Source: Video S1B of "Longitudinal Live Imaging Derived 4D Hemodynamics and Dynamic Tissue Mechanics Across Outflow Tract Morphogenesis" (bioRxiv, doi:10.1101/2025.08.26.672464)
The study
The authors image the hearts of living chick embryos, cultured outside the shell, by high-frequency ultrasound on days 4, 5 and 6 (stages HH21, HH24, HH27). From these scans they build moving models of the outflow tract, the passage from ventricles to great vessels, and simulate blood flow and wall mechanics.

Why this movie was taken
It shows outflow tract motion at one of the three stages, day 5 (HH24), in a normal, unperturbed White Leghorn embryo. It is a single-panel, greyscale B-mode ultrasound slice with no fluorescent label; grey level is echo strength. In such scans of chick embryos blood usually looks bright and speckled and tissue darker, though the paper does not state this. Blue and magenta asterisks are fixed marks, probably the proximal and distal cushion regions of the outflow tract; which is which is not stated. Acquisition was at 130 frames per second; the movie's playback speed, and whether its frames are raw or averaged over beats, are not given. Scale bar 1 mm.

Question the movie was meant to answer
How do the proximal and distal outflow tract cushions move during the heartbeat, and how does their timing compare?

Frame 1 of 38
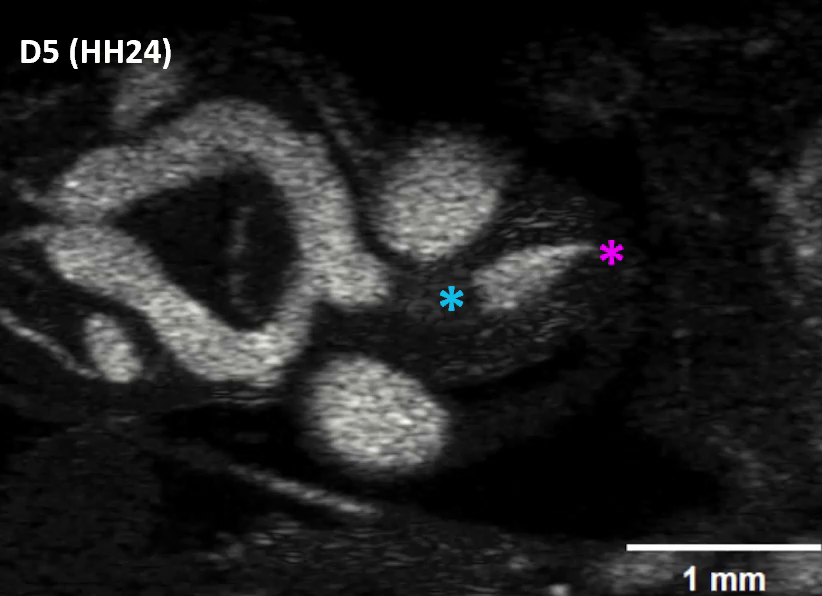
The embryo's outflow tract carries blood from the ventricles to the aortic sac and arch arteries. At HH24 it has no valve leaflets; a myocardial sleeve surrounds soft cushions of matrix and mesenchyme that will later help build the septum and semilunar valves. In younger chick hearts (HH18), ejection expands the tract, then the wall contracts and presses the cushions together from proximal to distal, preventing backflow (PMC3402486). The movie asks whether proximal and distal cushions open and close together or in sequence.

Taking bright speckle as blood, the arch arteries probably form the loop around the dark pharynx, with the aortic sac as its blunt stub facing the heart. The two rounded blood pools flanking the tract are probably the atria. By this anatomy the blue mark lies at the distal cushions and the magenta at the proximal ones, and the study's flow model of this stage labels the two ends in the same colours.

The tract is now closed distally: dark cushion tissue fills the gap between the aortic sac and a blood pocket in the mid-tract. That pocket tapers to a thin point at the magenta mark, so the proximal lumen is nearly closed too. Well-filled atria beside a closed tract suggest that ejection is over and the atria have not yet contracted, but a single slice cannot fix the phase, and blood may continue out of plane.

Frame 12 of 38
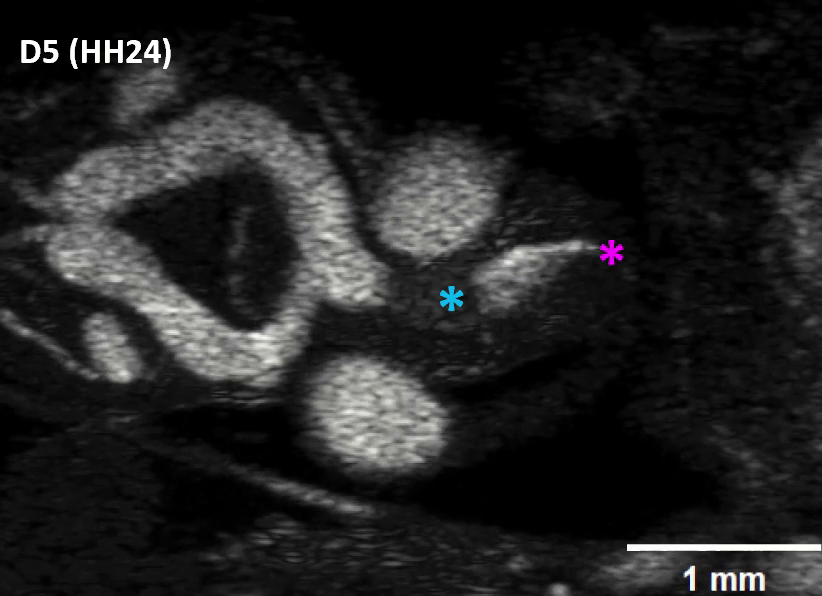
The outflow tract's cushions press further together in the proximal half, while the distal seal holds. Up to frame 11 the picture is held: even the speckle of the blood does not change, so this stretch shows neither a resting tract nor a pause in the beat. Motion appears only at frame 12. There the proximal half of the mid-tract pocket has thinned, from about 150 to 105 µm midway along it, into a narrow bright streak ending at the magenta mark, as the cushion tissue on the side away from the nearer atrium moves in against it. The distal cushions still fill the gap to the aortic sac, so nothing in this plane shows ejection.

Both atria are full, and the farther one is about 5% larger than before, so they are probably still taking in venous blood and have not started to contract. This fits the interval after ejection, with the ventricle cut off from the aortic sac. The proximal thinning is probably the end of sleeve contraction or recoil squeezing the cushions together. A tug or twist of the tract base, or tissue sliding through the plane, could look the same.

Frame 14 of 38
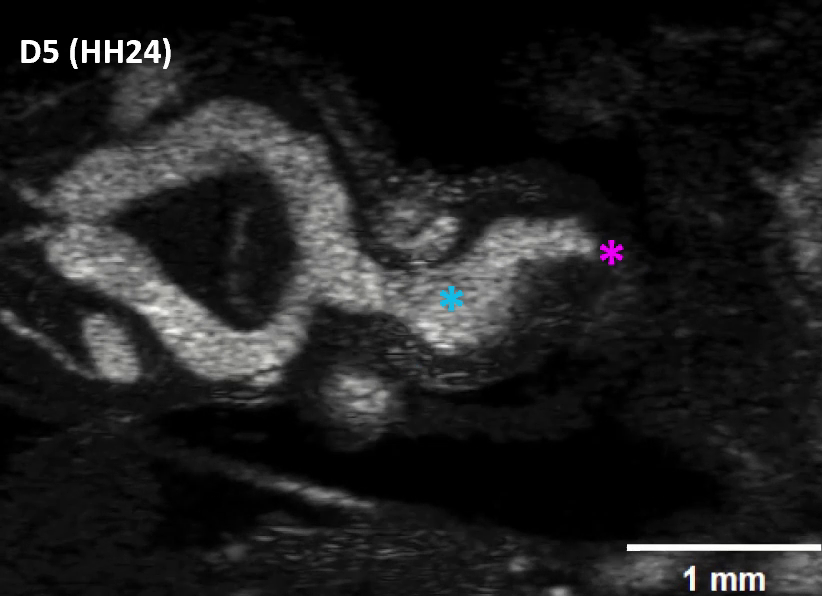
The ventricle is now ejecting, or just starting to, and the outflow tract has opened along its visible length. The distal cushions, sealed at frame 12, have parted around the blue mark, so one blood column joins the mid-tract to the aortic sac. The proximal streak has widened into a broad channel reaching almost to the magenta mark. Rising pressure probably pushes the soft cushions aside and bulges the distal wall outward.

Both atria have shrunk to small remnants, the farther one to about a fifth of its area at frame 12, which fits atrial contraction topping up the ventricle and places frame 12 before that contraction. Some shrinkage could instead be the atria shifting out of plane as the heart moves. In HH25 chick hearts the atria contract while the ventricle relaxes and then refill during ejection (PMC6889516). Atrial emptying and tract opening within a single step therefore mean that the movie skips time here, if both are real.

Both cushion regions are open here, but these frames do not settle which parted first. The arch arteries barely change calibre.

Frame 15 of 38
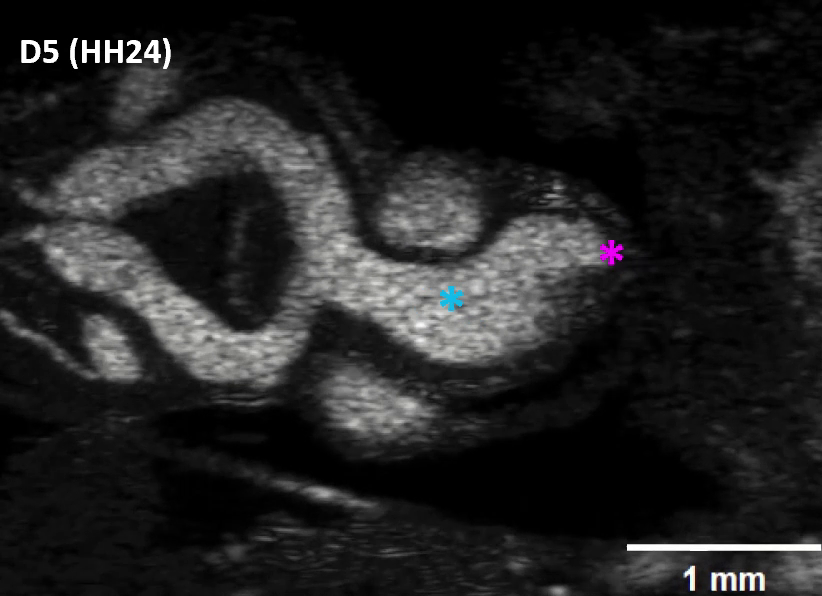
The ventricle is in full ejection, and the outflow tract is being distended by the blood it receives. The lumen has widened along its whole visible length. Distally, the narrow, hazy neck at the aortic sac has become a broad, evenly speckled channel. More proximally, the lumen has spread into the thick dark cushion on the side away from the nearer atrium, leaving a thinner rim. Since cushion matrix is nearly incompressible, pressure probably flattens it against the sleeve and displaces it around or along the tract, while the relaxed sleeve stretches.

Both atria have regained rounded blood pools. With the atrioventricular cushions presumably shut, venous return would refill the relaxing atria during ejection. Such recovery in one step again suggests skipped time, though movement through the plane may contribute.

Both cushion regions widen together here, so their opening order remains unresolved. The arch arteries hardly widen, so the tract itself takes up most of the visible expansion.

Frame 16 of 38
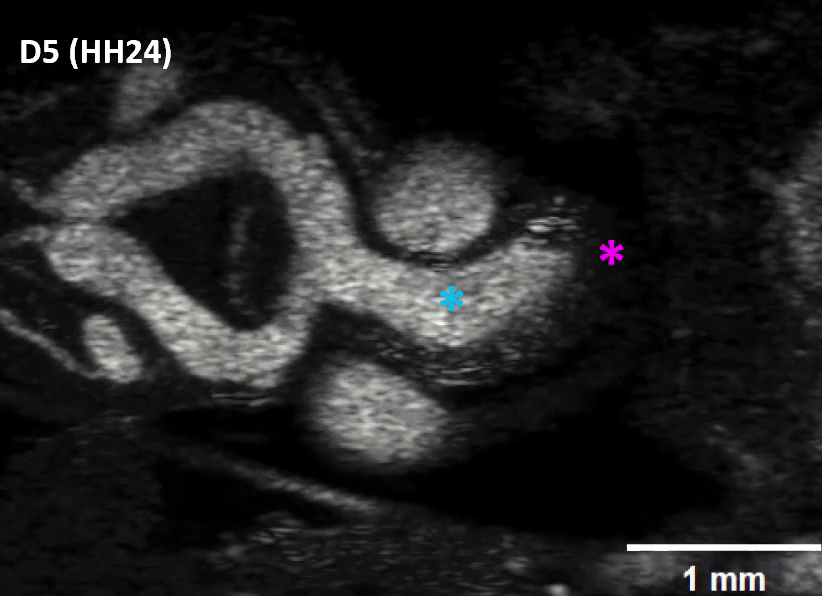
The outflow tract is probably passing from ejection to closure, and it starts at the ventricular end. The proximal lumen, which reached the magenta mark at frame 15, now stops well short of it in dark tissue. The distal channel around the blue mark stays open to the aortic sac, although it has narrowed. The cushion and wall opposite the nearer atrium have thickened inward again, reversing the earlier thinning.

This is the first clear difference in timing here: the proximal region closes, at least in this plane, while the distal one is still open. That fits a contraction wave in the sleeve travelling away from the ventricle, squeezing blood onward and limiting backflow. Falling pressure with elastic recoil could add to the narrowing. The tract base may also have slid out of plane, since nearby wall echoes shift too.

Both atria have enlarged further, consistent with continued venous filling against closed atrioventricular cushions. The arch arteries keep nearly the same calibre.

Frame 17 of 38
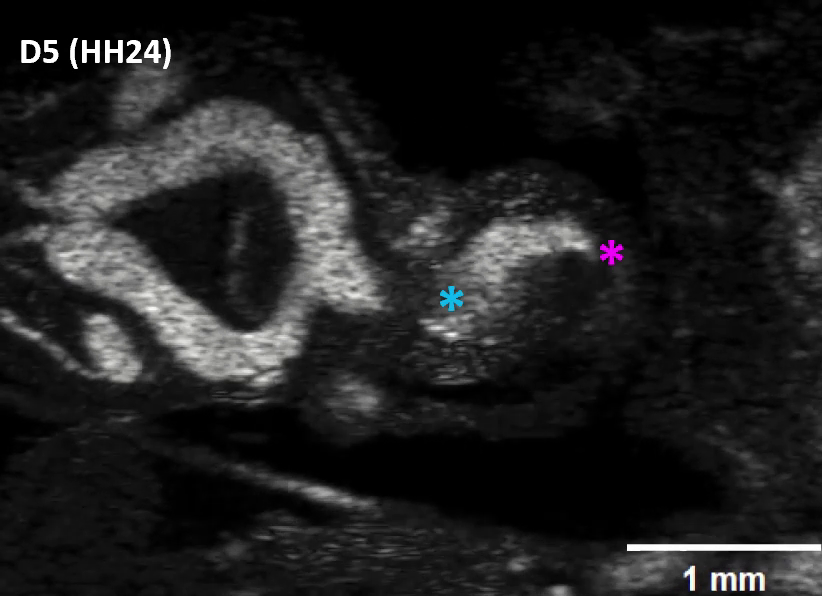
The heart has probably moved on to the start of another beat, with the atria emptied and blood entering the proximal outflow tract before the distal cushions part. Both atria have collapsed from full pools to faint remnants, as at frame 14. A broad blood channel now reaches almost to the magenta mark, while dark tissue again separates the mid-tract blood from the blunt aortic sac.

Distal closure and atrial emptying in one step suggest that the movie skipped the end of ejection and the resting phase, so the closing wave proposed at frame 16 cannot be followed to its end.

The state itself is informative: proximal open with distal sealed is what would be expected if rising ventricular pressure separates the cushions from the ventricular end outward. However, the tract has shifted and curved, so the distal lumen may have left the plane, or the channel may hold blood left from the previous beat. The arch arteries keep their calibre.

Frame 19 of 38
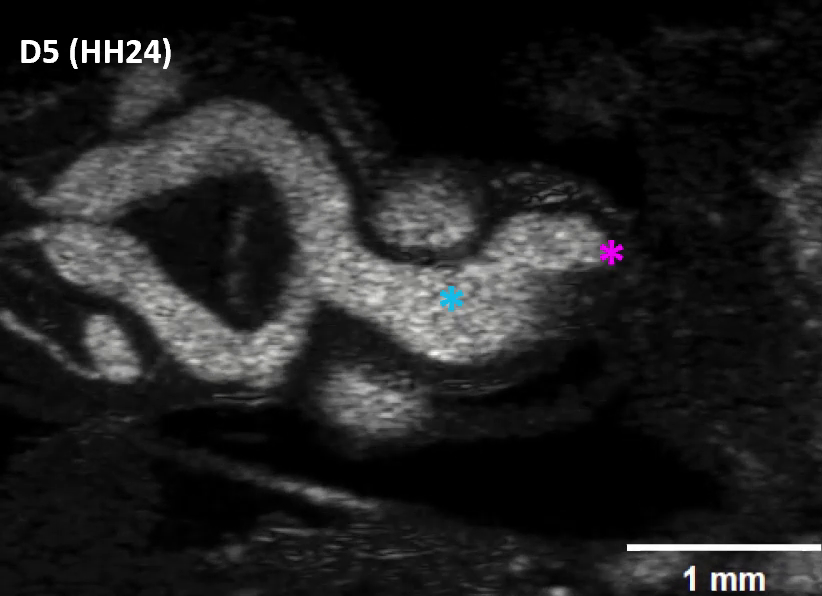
The ventricle is ejecting again, and its pressure has now opened the distal cushions that were still sealed at frame 17. One blood column runs from the magenta mark past the blue mark into the aortic sac. The proximal channel, already open, has nearly doubled in width close to the magenta mark, from about 135 to 250 µm. The distal region changes most: the sealed gap has become a lumen about 450 µm wide that bulges away from the nearer atrium, and the cushion and wall there are reduced to a thin dark rim.

Proximal blood first, distal parting second supports opening from the ventricular end outward, as expected if the cushions are pushed apart passively by advancing blood. The frame 17 caveat about tract bending out of plane still applies, so the delay cannot be measured.

Both atria have refilled to rounded pools, consistent with venous return behind closed atrioventricular cushions. They are smaller than at frame 15 and the tract is slightly less distended, so this is probably an earlier point in ejection than frame 15 showed. The arch arteries again barely widen, so the compliant tract probably absorbs much of the visible pulse.

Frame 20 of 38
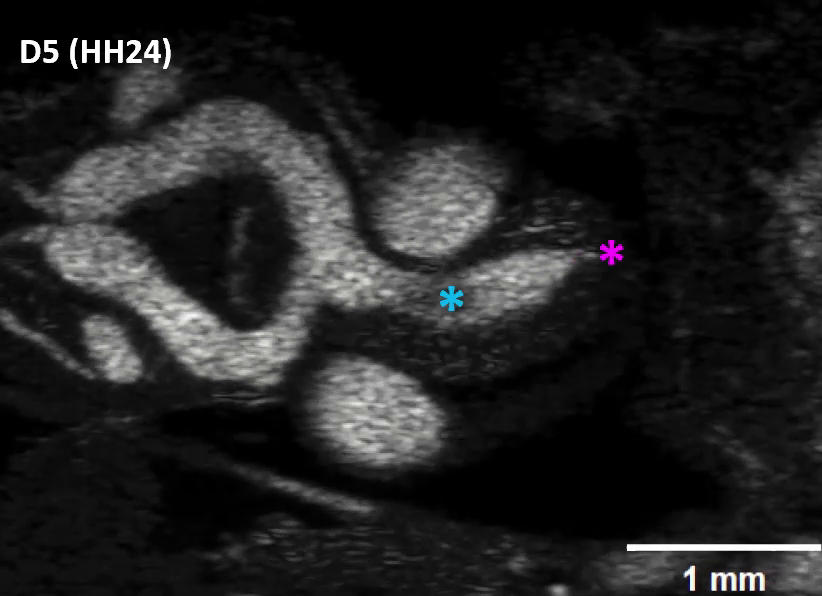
The ventricle has probably finished ejecting, and the outflow tract is closing down around the blood left inside it. The wide distal lumen of frame 19 has shrunk to a dim, hazy neck at the blue mark, while the proximal lumen, broad before, tapers to a thin streak at the magenta mark. The cushion opposite the nearer atrium has thickened again, as expected when distending pressure falls and the sleeve recoils or contracts. The hazy neck is probably a slit-like lumen sharing the slice thickness with cushion tissue.

Both ends are narrow, yet a blood pocket persists between them. That weakens a simple sweep emptying the tract from ventricle to sac, as suggested at frame 16; the two cushion regions may instead act as separate seals. Blood leaving the plane, or the skipped time, could also explain it.

Both atria are now large and rounded, consistent with filling through ejection. The arch arteries keep their calibre and stay full, so they have not visibly drained back.

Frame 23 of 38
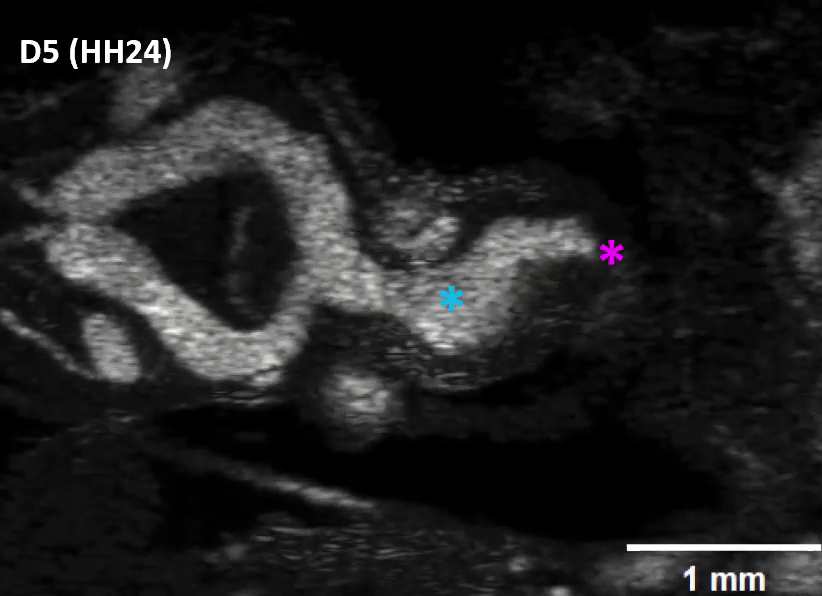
The outflow tract completes its closure, and the movie then returns to moments it has already shown. At frame 21 the picture is simply held. By frame 22 the distal cushions have met, replacing the hazy neck around the blue mark with dark tissue and cutting off a mid-tract blood pocket from the still-full aortic sac. The proximal lumen had already tapered to a thin streak, so the distal seal forms last, consistent with closure moving away from the ventricle. The pocket that remains still argues against complete emptying. The atria are now at their fullest, so the distal seal is in place before they contract.

Frames 22 and 23 carry the same blood speckle as frames 12 and 14. Flowing blood would not repeat its speckle in a new beat, so this is the same recording replayed, not another heartbeat. Frame 23 therefore again shows early ejection with shrunken atria and a distal lumen bulging away from the nearer atrium, while thick cushion remains proximally on that side. Pressure may be deforming the softer distal wall first, or the tract may have bent through the plane. This view was already past the parting of the distal cushions, so it neither confirms nor contradicts the proximal-first state of frame 17.

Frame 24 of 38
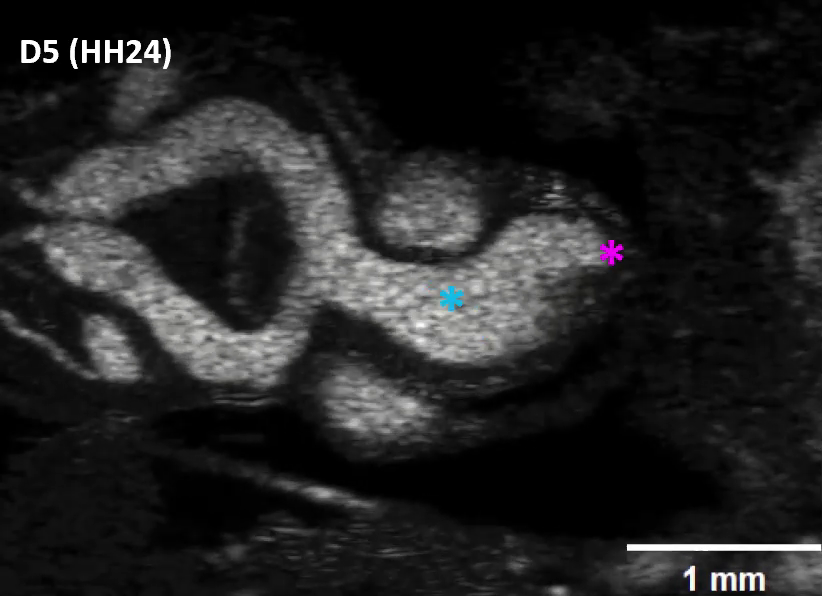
The ventricle is driving the outflow tract to full distension, in a replay of the moment shown at frame 15. The hazy neck between the blue mark and the aortic sac has become a broad, evenly speckled channel, so the distal cushions have separated fully. The proximal lumen has also thickened up to the magenta mark, from about 150 to 255 µm near it, so both regions were still opening after frame 23. The blood-filled area of the tract grows by about half in this step.

The expansion is uneven. Opposite the nearer atrium, the distal cushion and wall form a thin rim, while a wedge of dim cushion tissue still narrows the proximal lumen. This keeps alive the idea that the distal part yields more to pressure, though cushion bulk or the angle of the slice could also explain it.

Both atria have refilled, again consistent with venous return behind closed atrioventricular cushions. The arch arteries hardly widen. Because the blood speckle is the same as at frame 15, this is no new evidence that the beat is regular, and since opening was already under way at frame 23, the order is not tested here.

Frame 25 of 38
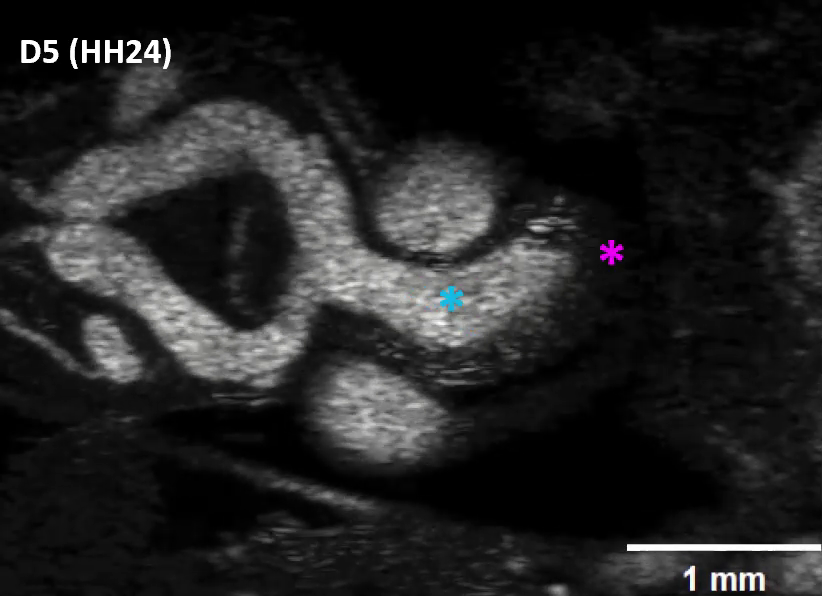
The outflow tract has probably passed from full distension into late ejection, and it is narrowing first at its ventricular end. Dark tissue now replaces blood at the magenta mark and the proximal lumen ends bluntly short of it, while the distal channel around the blue mark, though slimmer, still opens broadly into the aortic sac at more than 400 µm. Opposite the nearer atrium, cushion and wall have thickened back inward, as expected when the sleeve contracts or recoils around falling pressure.

This is the moment of frame 16 replayed, with the same blood speckle, so it does not show that proximal narrowing recurs from beat to beat. A shift of the tract base through the plane also remains possible. Wall echoes beside the proximal lumen have moved, and at frame 20 a thin streak reached the magenta mark again, so displacement probably contributes.

Both atria have enlarged further, consistent with continued venous filling during ejection; the arch arteries keep nearly the same calibre.

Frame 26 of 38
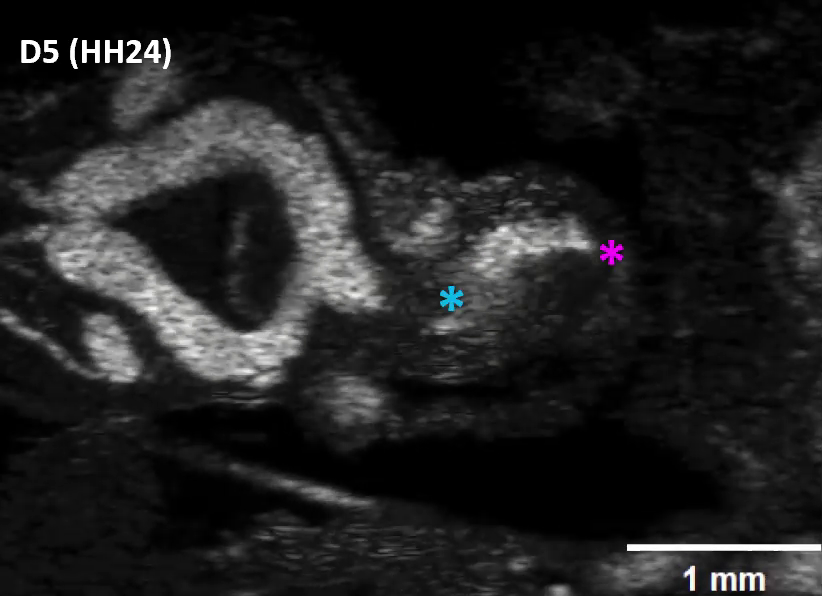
The heart has probably jumped to the end of atrial contraction, just before or at the onset of ejection, with the distal cushions still sealed. Both atria have collapsed to small, dim blood remnants, with speckled tissue, probably contracted wall, around the nearer one. Dark tissue again separates the blunt, full aortic sac from the blue mark, while a bright channel reaches almost to the magenta mark.

This is a slightly different instant from frame 17, probably just before it in the same recorded beat: the atria hold a little more blood, the tract a little less, while the speckle in the arch arteries is almost unchanged. Read in that order, blood thickens along the proximal channel and spreads toward the blue mark while the distal cushions stay closed. That supports opening from the ventricular end, but within one beat and not as an independent repeat. The channel near the magenta mark is about twice as wide as the thin streak at frames 12 and 22, which suggests incoming blood. Residual blood shifted as the tract bends could look similar.

A hazy tongue extends toward the blue mark, perhaps a slit between cushions about to part. The final closure and the filling period were skipped, so frame 25's proximal-first narrowing cannot be followed to its end here. The arch arteries remain full.

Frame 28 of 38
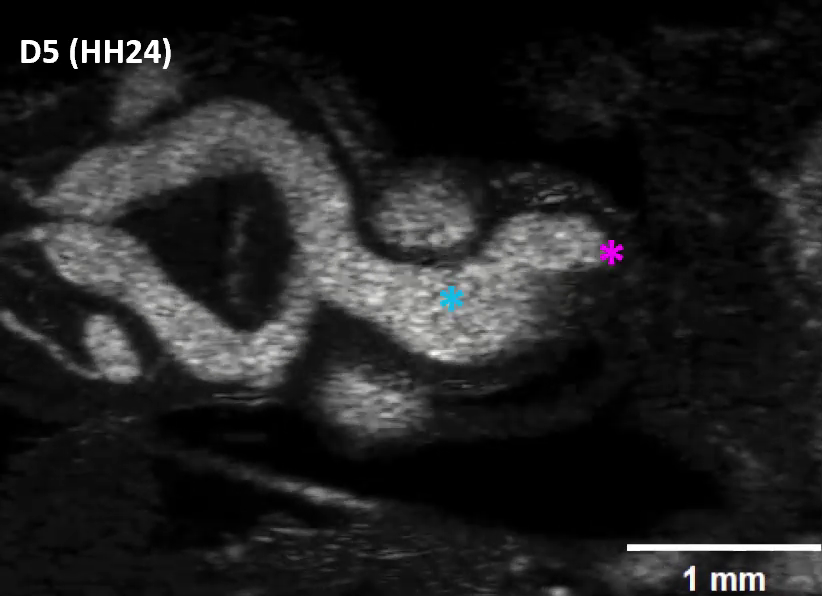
The ventricle is again shown in ejection, and the distal cushions that were sealed at frame 26 have been driven apart. Blood now runs unbroken from the magenta mark, past the blue mark, into the aortic sac. The proximal channel has widened from about 140 to 250 µm near the magenta mark, while the distal lumen goes from closed to about 450 µm and balloons away from the nearer atrium, leaving a thin cushion and wall rim there. A proximal cushion wedge persists.

Proximal blood ahead of distal parting is what advancing blood would produce if it pushes the cushions apart passively. Frame 28 is the moment of frame 19 replayed, with the same blood speckle, so it does not add a second beat to that sequence. Tract bending through the plane could still mimic the delay.

Both atria have refilled to rounded pools, consistent with venous return behind closed atrioventricular cushions. The arch arteries barely widen.

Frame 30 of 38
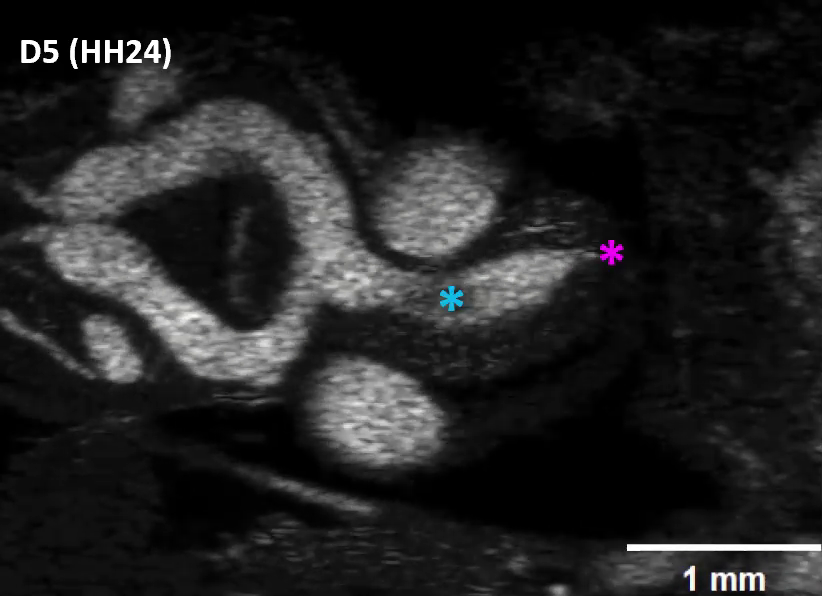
The ventricle completes ejection, and the outflow tract goes from near its greatest distension to near closure. At frame 29, a moment not shown before, blood spreads into the proximal cushion wedge that persisted at frame 28, leaving a thinner rim opposite the nearer atrium. That wedge therefore yields after the distal bulge forms, so its persistence at frames 24 and 28 may reflect delay rather than lasting stiffness, unless it simply slid through the plane. Meanwhile the lumen near the magenta mark narrows by almost half, from about 250 to 135 µm, ending in a small tip, while the distal channel stays about 500 µm wide. This again suggests that narrowing starts proximally; by its atrial filling, frame 29 falls just before the proximal closure of frames 16 and 25.

By frame 30 the cushion opposite the nearer atrium has thickened strongly inward, as falling pressure and sleeve contraction or recoil would produce. Only a hazy neck remains at the blue mark, and a tapered blood pocket lies between it and the proximal end. The blood speckle is that of frame 20, so this is the same recorded moment.

Both atria enlarge at each step, consistent with steady venous filling through ejection. The arch arteries stay full with little calibre change.

